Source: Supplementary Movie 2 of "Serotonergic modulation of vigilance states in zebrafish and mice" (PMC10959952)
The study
The authors expose zebrafish to conspecific alarm substance (CAS, a skin extract that signals danger), and record behaviour and brain activity to look for neural activity that goes with vigilance.

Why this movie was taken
It shows neuronal activity in the dorsal pallium, in the forebrain, after CAS application. The fish (4-5 weeks old, Tg(HuC:H2B-GCaMP6f)) was anaesthetised for mounting, pinned dorsal side up with the skull over the pallium removed, and superfused. Nearly all neurons carry the calcium sensor GCaMP6f in their nuclei (grey, brighter when calcium rises). Two-photon imaging covered six layers of the whole dorsal pallium, both hemispheres; how the layers are combined or ordered in the movie is not stated. Pink circles mark seven neurons; the pink traces low in the picture are calcium signals. The recording lasts 7 min and plays at 7.5x. The methods give 2.58 frames per second for acquisition. No clock or scale bar is visible in the first and last frames, and the moment of CAS application within the movie is not stated.

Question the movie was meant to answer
How does the calcium activity of dorsal pallium neurons behave over time and across the two hemispheres after CAS?

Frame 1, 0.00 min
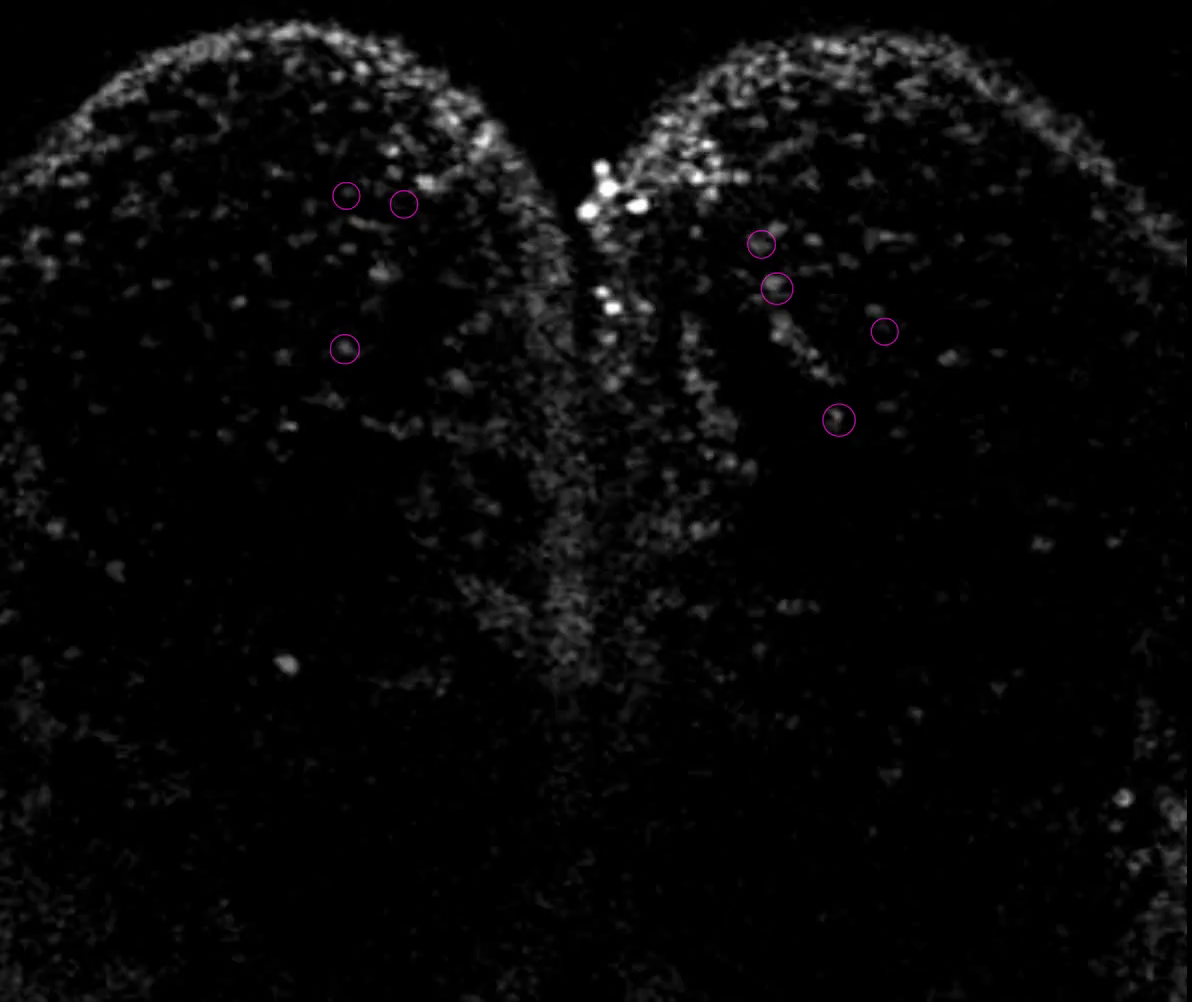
The zebrafish dorsal pallium, the roof of the forebrain, lies here as two hemispheres meeting at the midline. In teleosts the pallium is everted and receives olfactory information directly and through relays from the olfactory bulbs; parts of it are compared with the mammalian amygdala, hippocampus and cortex. CAS is a chemical danger cue detected largely by smell, so the experiment asks whether pallial neurons carry activity that could sustain vigilance, either as brief responses or as lasting, recurring activity, and whether the two sides share it.

Each neuron reports through GCaMP6f in its nucleus. Spiking raises cytosolic calcium, which spreads into the nucleus, so the signal is slow and blurs single spikes. Fibre-rich neuropil stays dark because it contains few nuclei.

At this moment most visible neurons are dim. Nuclei pack densely along the outer rim and midline and scatter more sparsely inside. The seven circled cells, three in one hemisphere and four in the other, are faint or almost dark, consistent with low calcium. A few neurons at the medial edge of the four-cell hemisphere are much brighter; they may be active, express more sensor or be unhealthy, which one frame cannot separate. Nor does it show whether CAS has arrived.

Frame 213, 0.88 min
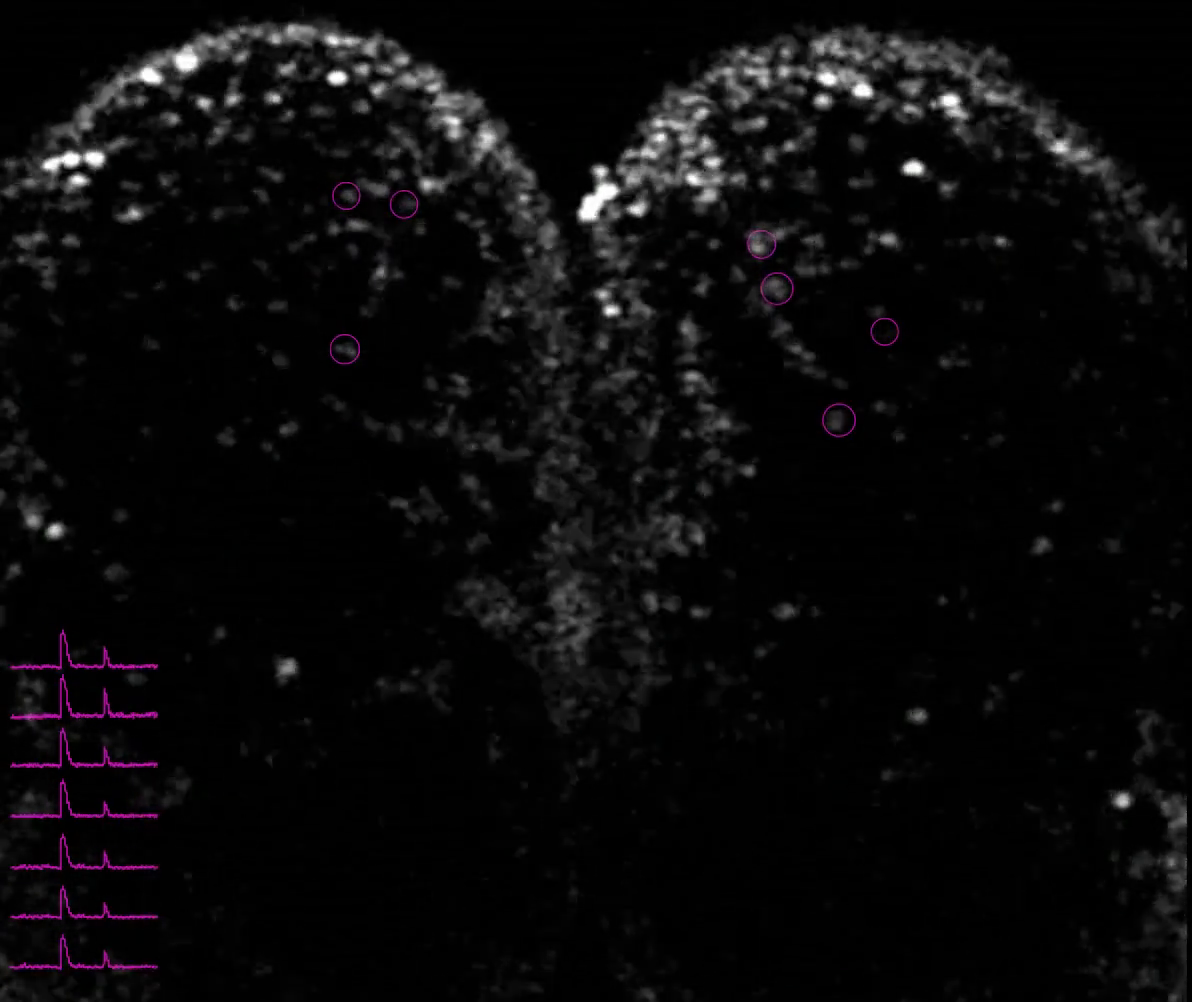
The seven circled neurons fire together, across both hemispheres, as part of a larger ensemble. Their traces stay flat for about 18 s, then all rise abruptly and fall back within a few seconds. Uncircled neighbours light up with them: cells around the upper circled pair on the three-cell side, and on the four-cell side a string below the upper pair and a column nearer the midline. The sharp rise and slower decay look like a burst of spikes followed by calcium clearance, since the anatomy stays in place.

About 15 s later a second burst recruits fewer cells. Every trace shows a smaller transient, yet in the tissue the upper circled cells flash almost as brightly as before while the lowest circled cell on each side barely changes. The burst thus shrinks mainly by leaving cells out, and the traces do not follow the circled nuclei in view one to one. A shared input, perhaps olfactory or neuromodulatory, or coupling through the anterior commissure, which carries pallial signals across in zebrafish slices [PMC5567264], could explain the synchrony; two events cannot separate these or show dependence on CAS.

By now the circled cells are back at baseline, yet rim neurons of both hemispheres, including a lateral cluster on the three-cell side, are bright, so other groups are active at other times. Among the bright medial neurons, those at the tip never dim, which favours high expression or poor health, whereas a neighbour has faded.

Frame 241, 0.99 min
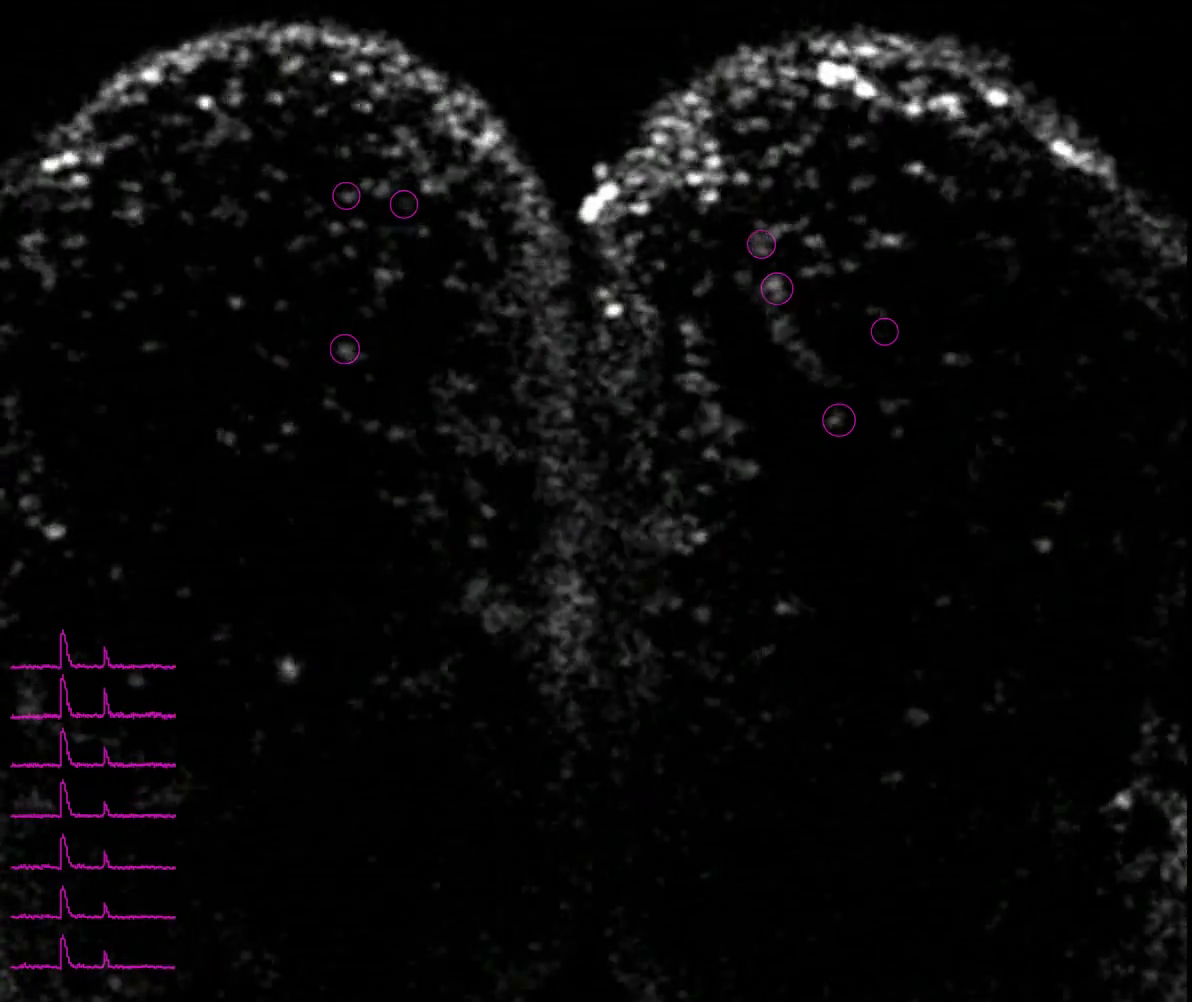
The outer-rim neurons pass through a quiet spell and become active again, while the seven circled cells stay silent. Their traces remain flat, now about 25 s after the second shared transient, so whatever drives the rim does not recruit them, which strengthens the view that separate groups are active at different times.

Over roughly the first 3 s the lateral cluster on the three-cell side, scattered rim cells on both sides and a solitary neuron just beneath the rim of the four-cell side all fade, a pace that fits calcium clearance after firing stops. Within the next few seconds part of the lateral cluster lights up again, and a larger set of rim neurons on the four-cell side brightens strongly. Neighbouring nuclei hold steady, which argues against a shift in focus or overall brightness.

Some rim cells therefore fire repeatedly, probably through local recurrent circuits or shared input. The near-simultaneous return on both sides hints at bilateral coordination, but one recurrence cannot establish it or tie it to CAS.

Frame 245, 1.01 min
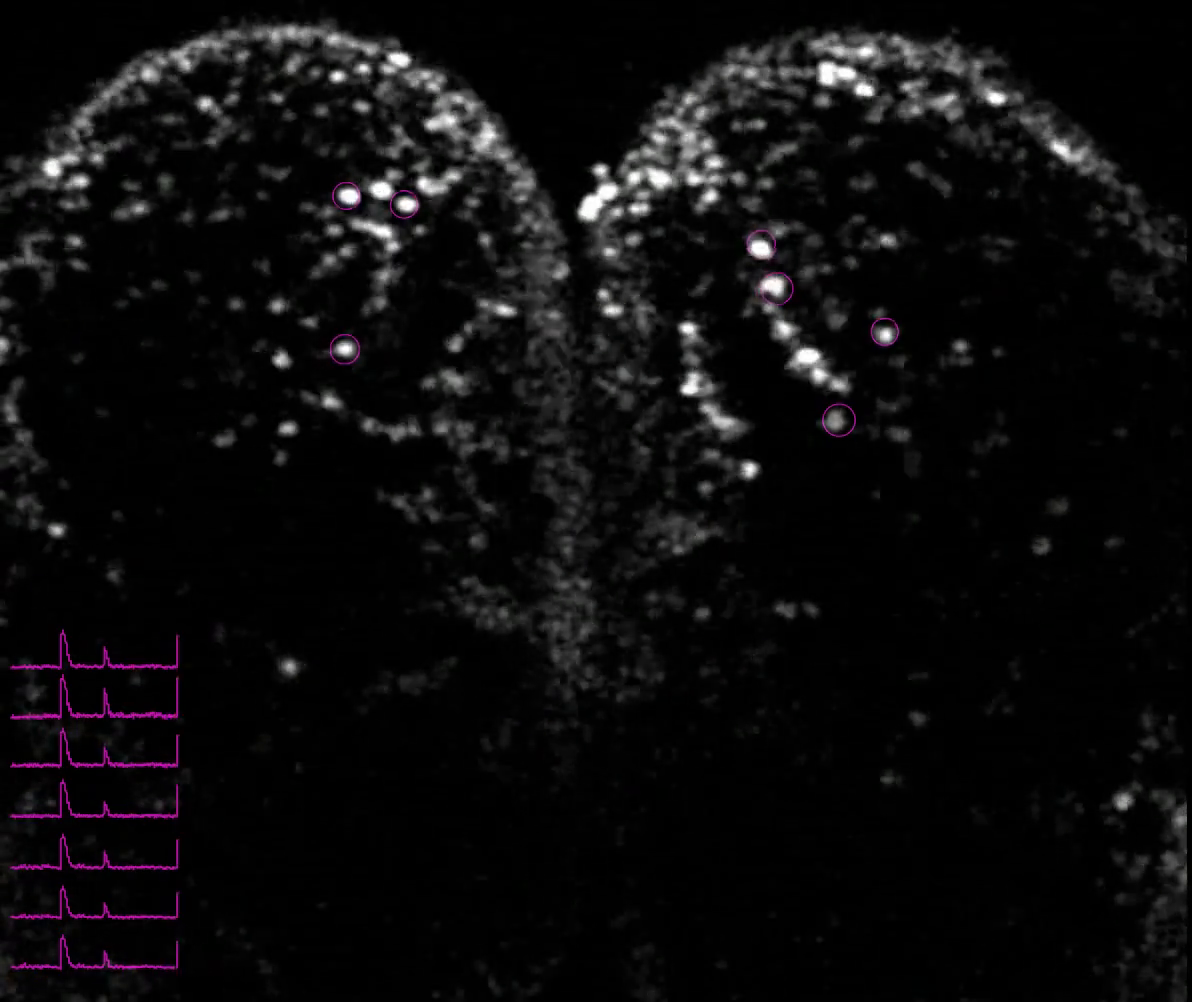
The seven circled neurons fire together for a third time, in both hemispheres. All seven traces jump within about a second, already larger than the second transient and nearing the first, and the lowest cells that stayed dark in the second burst now respond again. The same uncircled partners join: cells around the upper circled pair on the three-cell side, and on the four-cell side the string and the midline column.

The gaps, about 15 s and then 25 s, suggest irregular recurring bursts rather than a fixed rhythm. Onset this abrupt on both sides probably reflects a common input or commissural recruitment of a recurrent network. The nuclei move by only a small fraction of their width, so movement would not explain it.

The ensemble ignites on a rim surge: lateral rim neurons on both sides have been bright for 2 to 3 s and only begin to dim as it fires, while some medial rim cells brighten with it. Rim excitation may therefore help the ensemble reach threshold, or both may share a trigger. It is not sufficient, since an equally strong rim surge near 0.85 min produced no burst. Without the application time, recurrence still cannot be attributed to CAS.

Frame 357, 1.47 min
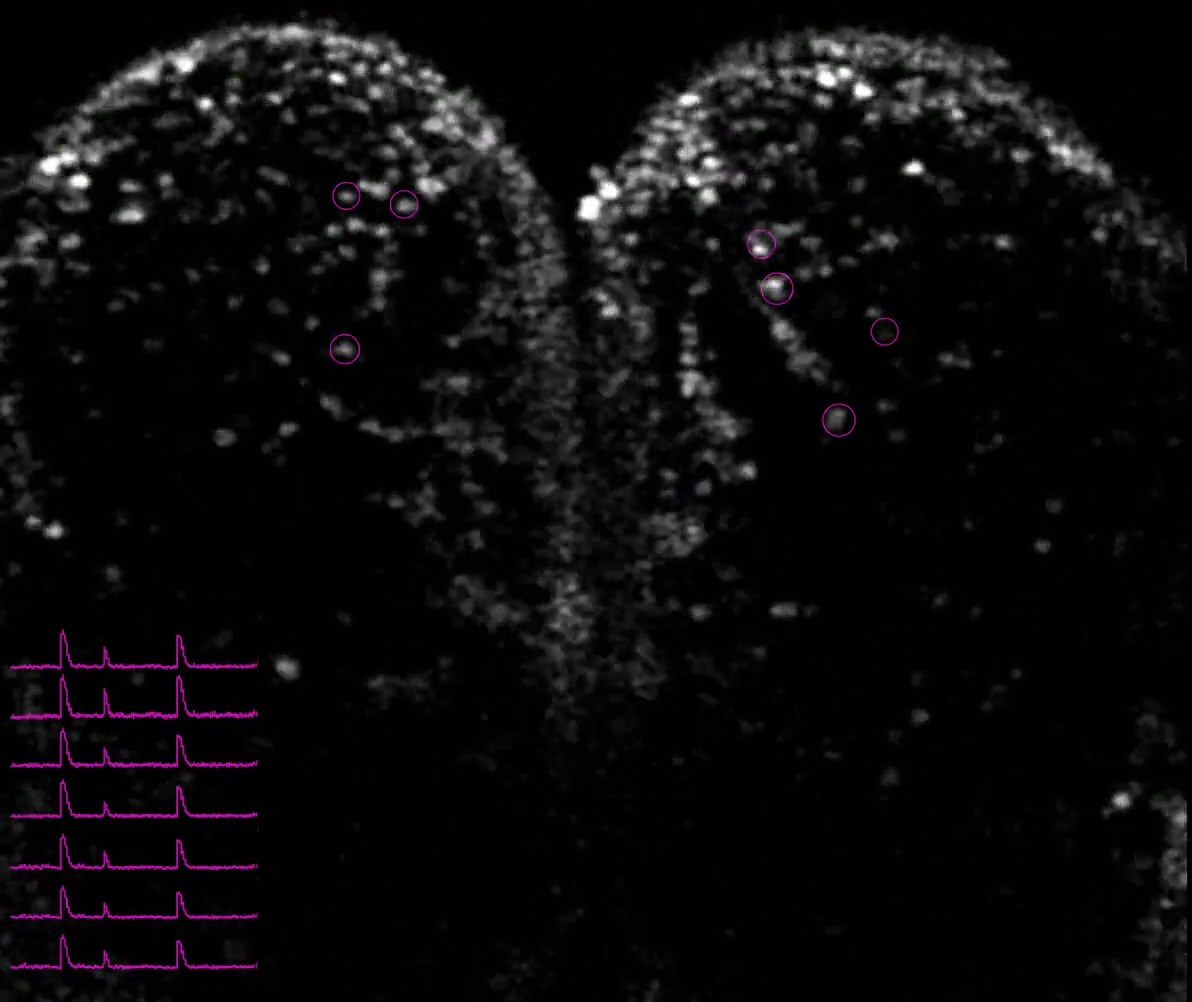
The circled ensemble switches off, stays silent for almost half a minute, and may now be starting to re-engage. All seven traces show the third burst falling back to baseline within about 5 s, a sharp rise and slower decay that fit calcium clearance and make tissue movement an unlikely cause. The burst nearly matches the first in size, so recurrence shows no steady run-down.

During the silence, rim neurons dim and then brighten again on both sides, including the three-cell side's lateral cluster, while the circled cells remain dark. The two groups thus do not simply fire together. In the last few seconds the rim is strongly active on both sides.

Within the last second, the upper circled pair on the four-cell side brightens modestly, along with the same string and midline column as before; circled cells opposite rise faintly, but the most lateral circled cell stays dark. The traces barely lift, so this could be weak, partial recruitment or the onset of a fourth burst. Repeated membership suggests a linked assembly, perhaps recurrently connected, that is silent between bursts.

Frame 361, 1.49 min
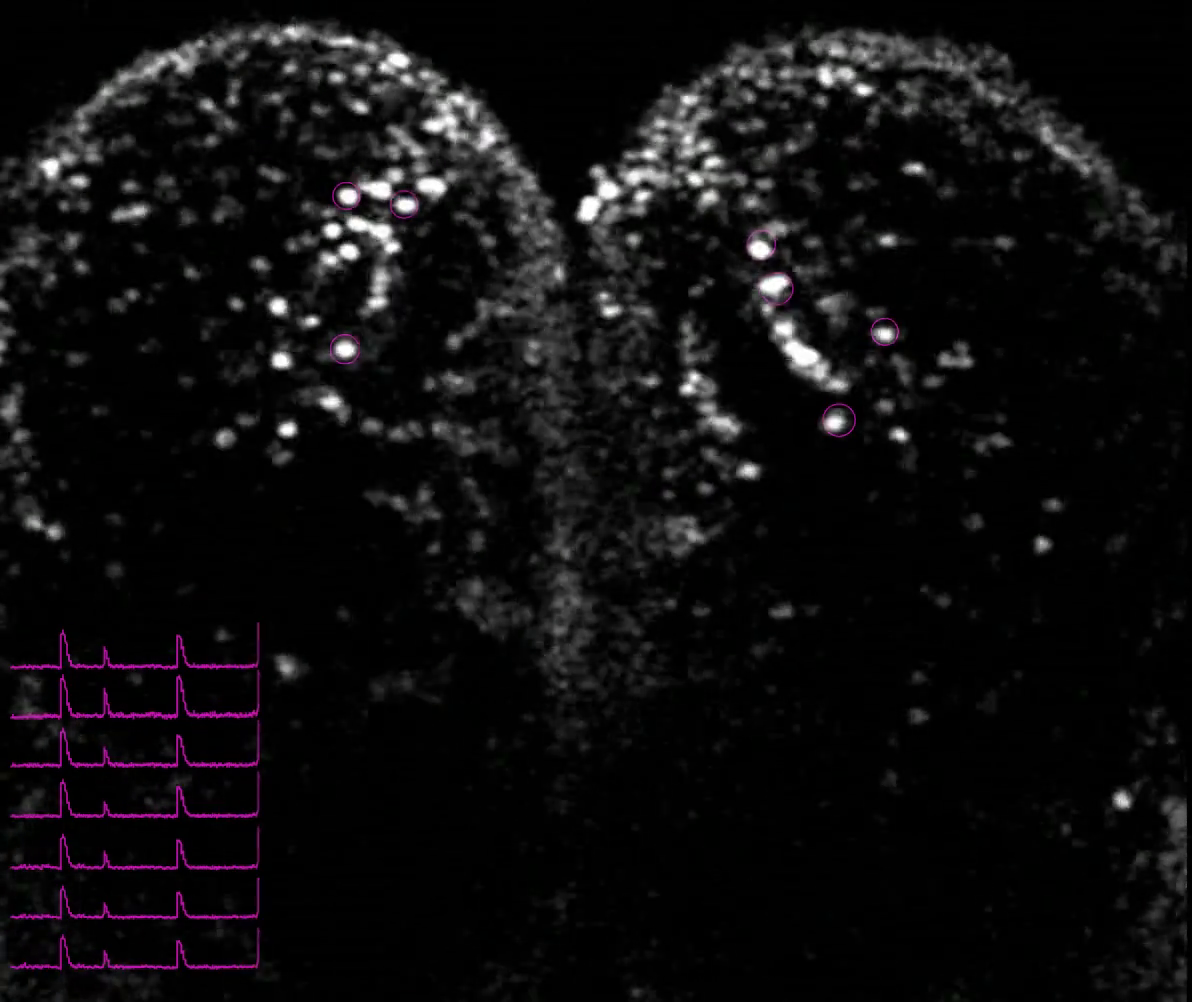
The faint re-engagement was the onset of a fourth burst, which now recruits all seven circled neurons in both hemispheres within about a second. The most lateral circled cell, dark a moment ago, is now bright. Every trace has shot up past its first peak, so this is the largest burst yet, after a gap of nearly 30 s. The ensemble still shows no run-down.

Many uncircled neurons join: an arc below the upper circled pair and scattered cells lateral to it on the three-cell side, and the string on the four-cell side. The midline column brightens too, about as much as in the earlier bursts, so it is a regular member. A weak start followed within a second by near-complete recruitment would fit recurrent excitation, though a strong common input remains possible.

Lateral rim neurons, active on both sides for about 3 s beforehand, now begin to dim as the ensemble fires, the same order as at the third burst. The rim surge may help ignition and inhibition may then follow, but this is a guess. Nuclei barely move, so a focus shift is a less likely cause.

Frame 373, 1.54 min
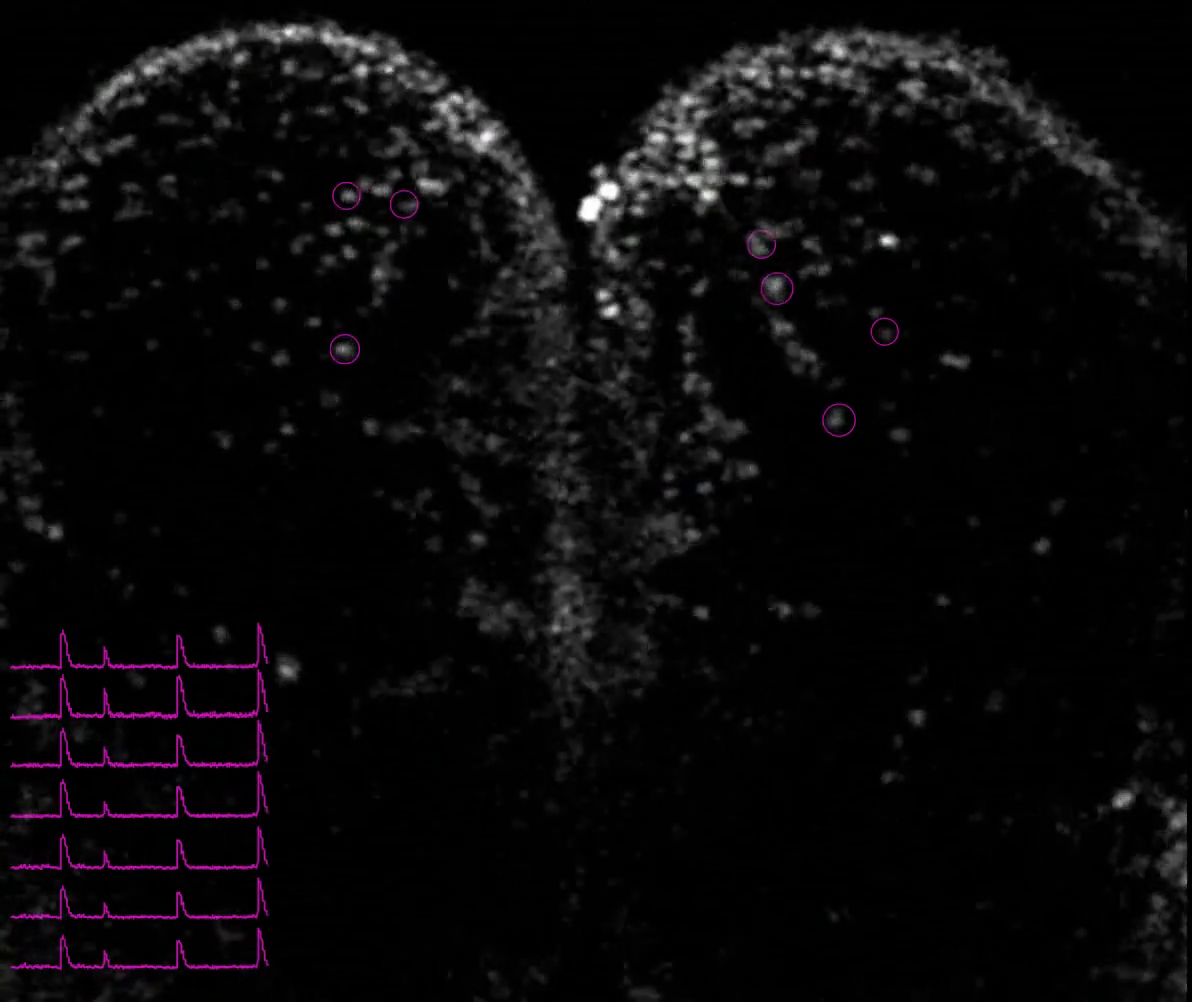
The fourth burst is ending in both hemispheres: the circled neurons fade from their peak to near baseline within about 3 s, and all seven traces fall together. The reporter clears calcium slowly, so firing probably stopped soon after the explosive onset. The largest burst was thus brief, and the ensemble did not hold sustained activity.

The decline is slightly staggered. On the four-cell side, the most lateral and lowest circled cells dim first, while the upper pair and the string below them linger, perhaps because those cells fired more or longer. The uncircled arc on the three-cell side and the midline column fade with the ensemble.

Lateral rim neurons on both sides have sunk below their usual level as the ensemble falls silent, although nuclei along the midline and at the bright medial tip hold steady. The rim therefore seems to be suppressed after the burst, by inhibition, by fatigue after its own surge or by loss of a shared drive. It has not rebounded, so simple release from inhibition by the ensemble gains no support here.

